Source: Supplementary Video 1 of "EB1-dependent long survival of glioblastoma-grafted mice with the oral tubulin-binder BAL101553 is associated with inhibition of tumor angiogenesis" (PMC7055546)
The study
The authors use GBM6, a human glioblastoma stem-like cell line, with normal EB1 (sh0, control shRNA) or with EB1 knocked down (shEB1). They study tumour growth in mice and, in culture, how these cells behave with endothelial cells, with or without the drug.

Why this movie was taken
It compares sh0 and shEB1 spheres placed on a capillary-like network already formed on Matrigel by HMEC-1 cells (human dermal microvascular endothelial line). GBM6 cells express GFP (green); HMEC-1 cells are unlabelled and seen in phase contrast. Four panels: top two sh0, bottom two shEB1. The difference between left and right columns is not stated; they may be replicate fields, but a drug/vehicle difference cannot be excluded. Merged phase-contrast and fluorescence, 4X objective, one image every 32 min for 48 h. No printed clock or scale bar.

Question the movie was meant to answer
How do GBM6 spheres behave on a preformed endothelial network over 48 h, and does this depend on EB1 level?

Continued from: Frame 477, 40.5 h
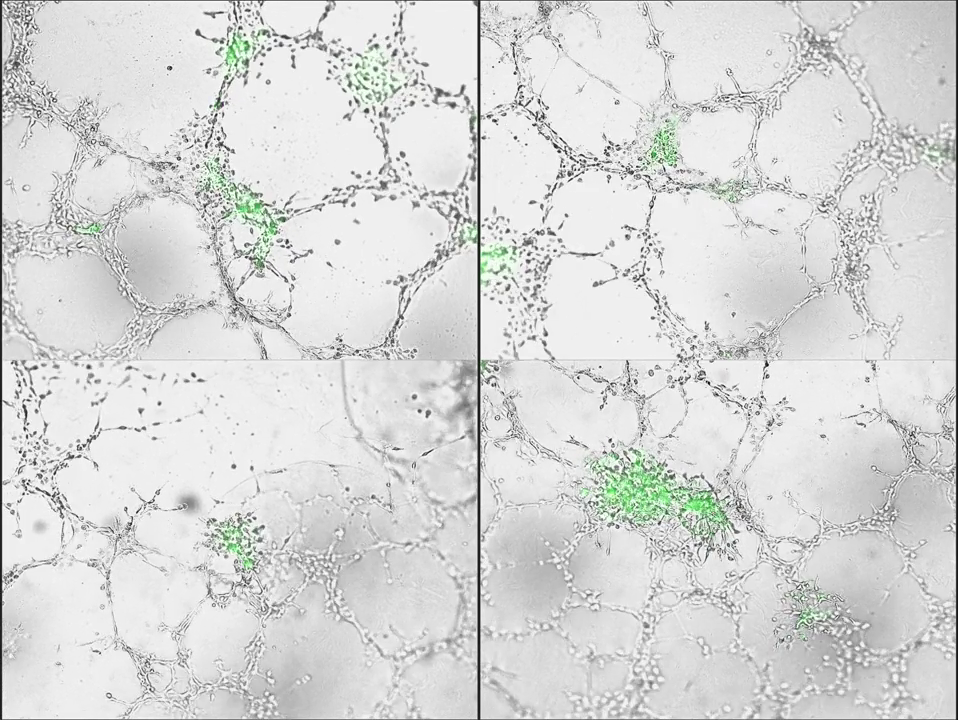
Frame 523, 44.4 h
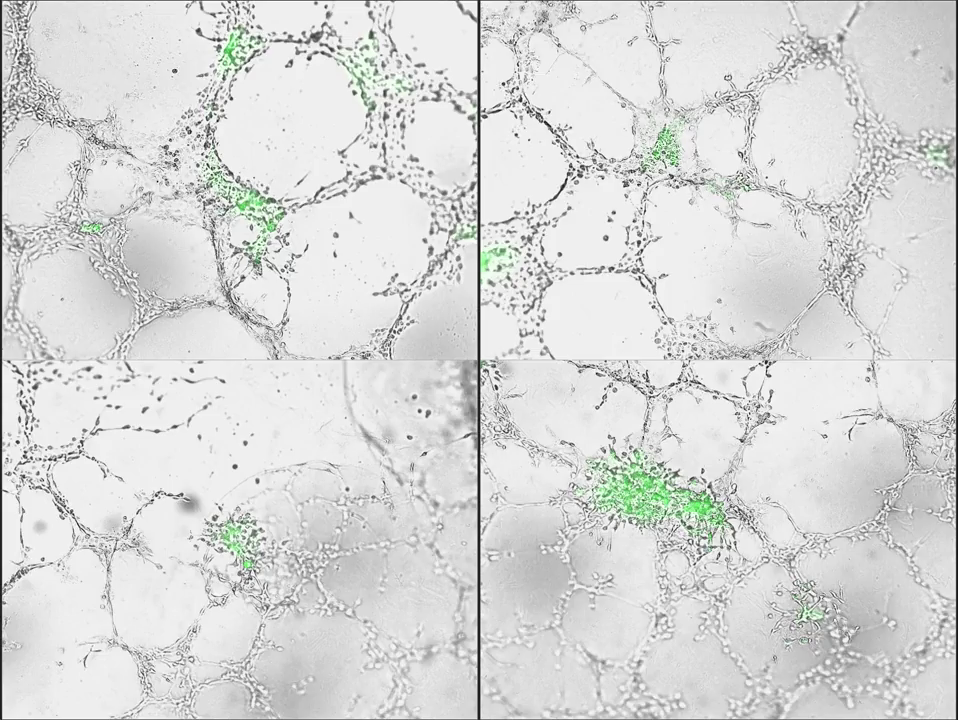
The HMEC-1 network is repairing as well as failing. In the second sh0 field, a blind strand grows back toward the GFP-positive group at the field's edge, meets it by about 43 h, and merges with a thin neighbouring link into one straight bridge by 44.4 h. The loosened cord above that group also re-condenses. These endothelial cells thus remain motile and contractile, probably using matrix tension and cell–cell contact to guide reconnection.

The control GBM6 cells follow the repair. In the first sh0 field, the gap beside the upper-branch sphere rounds up, and that sparse cluster redistributes along its rim, mostly late in the interval. Its opening was therefore reversible, though endothelial traction may have carried the cells. The long streak persists but bends and thickens toward its lower end.

The shEB1 cells remain largely clustered: the neck of the joined mass broadens slightly, and the small sphere's GFP-positive core tightens while spindly arms persist and a few GFP-positive cells stay separate from it. Protrusion without stable elongation still fits reduced polarity, but local cord geometry could explain it too.

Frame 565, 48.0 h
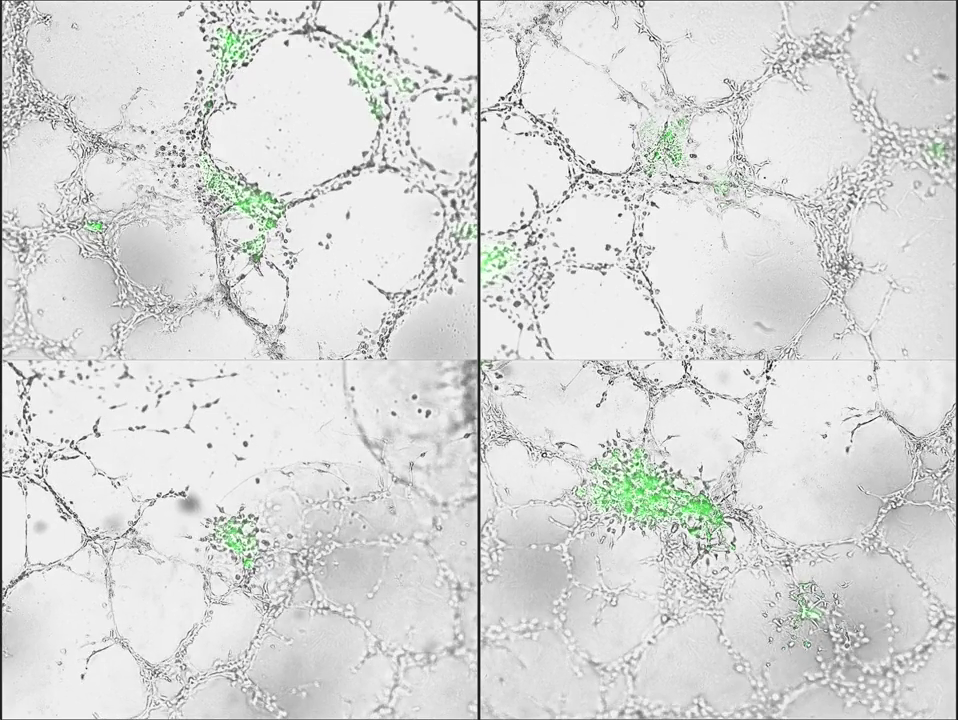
The HMEC-1 network ends still turning over, and the reconnection I read as repair at 44.4 h proves fragile. In the second sh0 field, that straight bridge loosens late into a sparse row of cells, and cells around the GFP-positive group at its end disperse. Cell–cell adhesion or matrix support is probably weakening, though cell loss can't be excluded. Beneath the large joined shEB1 mass, small endothelial loops crowd together and close.

The control GBM6 cells remain embedded in cords. The long streak and the rim-aligned upper-branch cells persist, but the small junction group in the second field bunches up and the strip above it frays.

The shEB1 cells remain clustered. The joined mass hardly moves, and the small sphere keeps its arms, with a few GFP-positive cells lying apart from its core.

Over 48 h, both conditions attach and spread. Three sh0 groups shift by more than one starting sphere diameter, and the small junction group by about four, while shEB1 groups shift by about half a diameter or less. sh0 cells also elongate along cords more often. Moving cords, few spheres, unequal sizes and unstated column conditions make an EB1 role in directed migration suggestive only.

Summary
Two cell populations reshape each other on a contractile matrix. HMEC-1 endothelial cells form tensed cords, and GBM6 cells exchange sphere cohesion for attachment to cords and matrix. At 0 h the spheres are compact. By 3.2 h spheres in both conditions have ragged edges and have enlarged, so adhesion and protrusion begin early. By 8.3 h sh0 cells stretch along cords, and by 18.6 h two groups form one continuous streak that persists, bent and thickened, to 48 h. shEB1 spheres spread more radially. Two large ones bridge at about 22 h and form a lobed mass whose GFP-positive area ends more than fourfold larger than at the start. A small one sends a short column of cells along its cord by 13.4 h, then opens into a star. Endothelial cells meanwhile contract, merge cords, close loops, and break and remake bridges, leaving larger gaps in much of the sh0 network; around one sh0 group at a field's edge, cords dissolve into scattered cells from about 23 h. After about 31 h some sh0 groups broaden or fray as nearby cords change. GBM6 crawling and endothelial traction probably act together, but the movie cannot separate them.

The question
Partly. GBM6 spheres in both conditions attach to the network, loosen and spread, and mostly stay local rather than dispersing through it. sh0 cells more often elongate along cords (8.3 to 23.1 h), and their groups shift further: three move by more than one starting sphere diameter over 48 h, one by about four, though the upper-branch group barely shifts. shEB1 groups shift by about half a diameter or less and more often remain radial. EB1 knockdown therefore does not block attachment or protrusion, and may reduce displacement and elongation along cords, in line with EB1-dependent GBM6 migration in earlier work (PMC4350359). The contrast is one of degree: shEB1 cells enter a cord at 8.3 to 13.4 h and bridge locally at about 22 h, and the upper sh0 group in the second field is a broad cluster by 35.4 h. Moving cords, few spheres, unequal sizes and starting contacts, a matrix fold and unstated column conditions prevent a firm conclusion, and drug effects cannot be read.

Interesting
1. sh0 alignment seems to follow cord integrity: one group spreads as its cord loosens at about 40 h, then lines a gap's rim by 44 h. Cord tension may guide or carry the cells. Moderate confidence in the association, low in cause. Test by laser-cutting cords, or inhibiting endothelial contractility before adding spheres, while tracking single cells.

2. In one shEB1 field, a collapsing endothelial cord is drawn in against the sphere between 3.2 and 18.6 h, and a loose strand likewise balls up against the sh0 node sphere by 8.3 h. The tumour cells may attract or pull on endothelium, or loose matrix may simply give way; EB1 level is unlikely to be the cause. Low confidence. Test with embedded beads for traction mapping, with cell-free spheres as controls.

3. shEB1 spheres acquire a fringe of cells lacking clear GFP, conspicuous at 35.4 and 48.0 h, with some faintly GFP-positive cells among them. The rest could be recruited endothelial cells, or GBM6 cells with weak GFP. High confidence in the fringe, low in its identity. Test by labelling HMEC-1 nuclei and staining for CD31, with EB1 re-expression to check specificity.

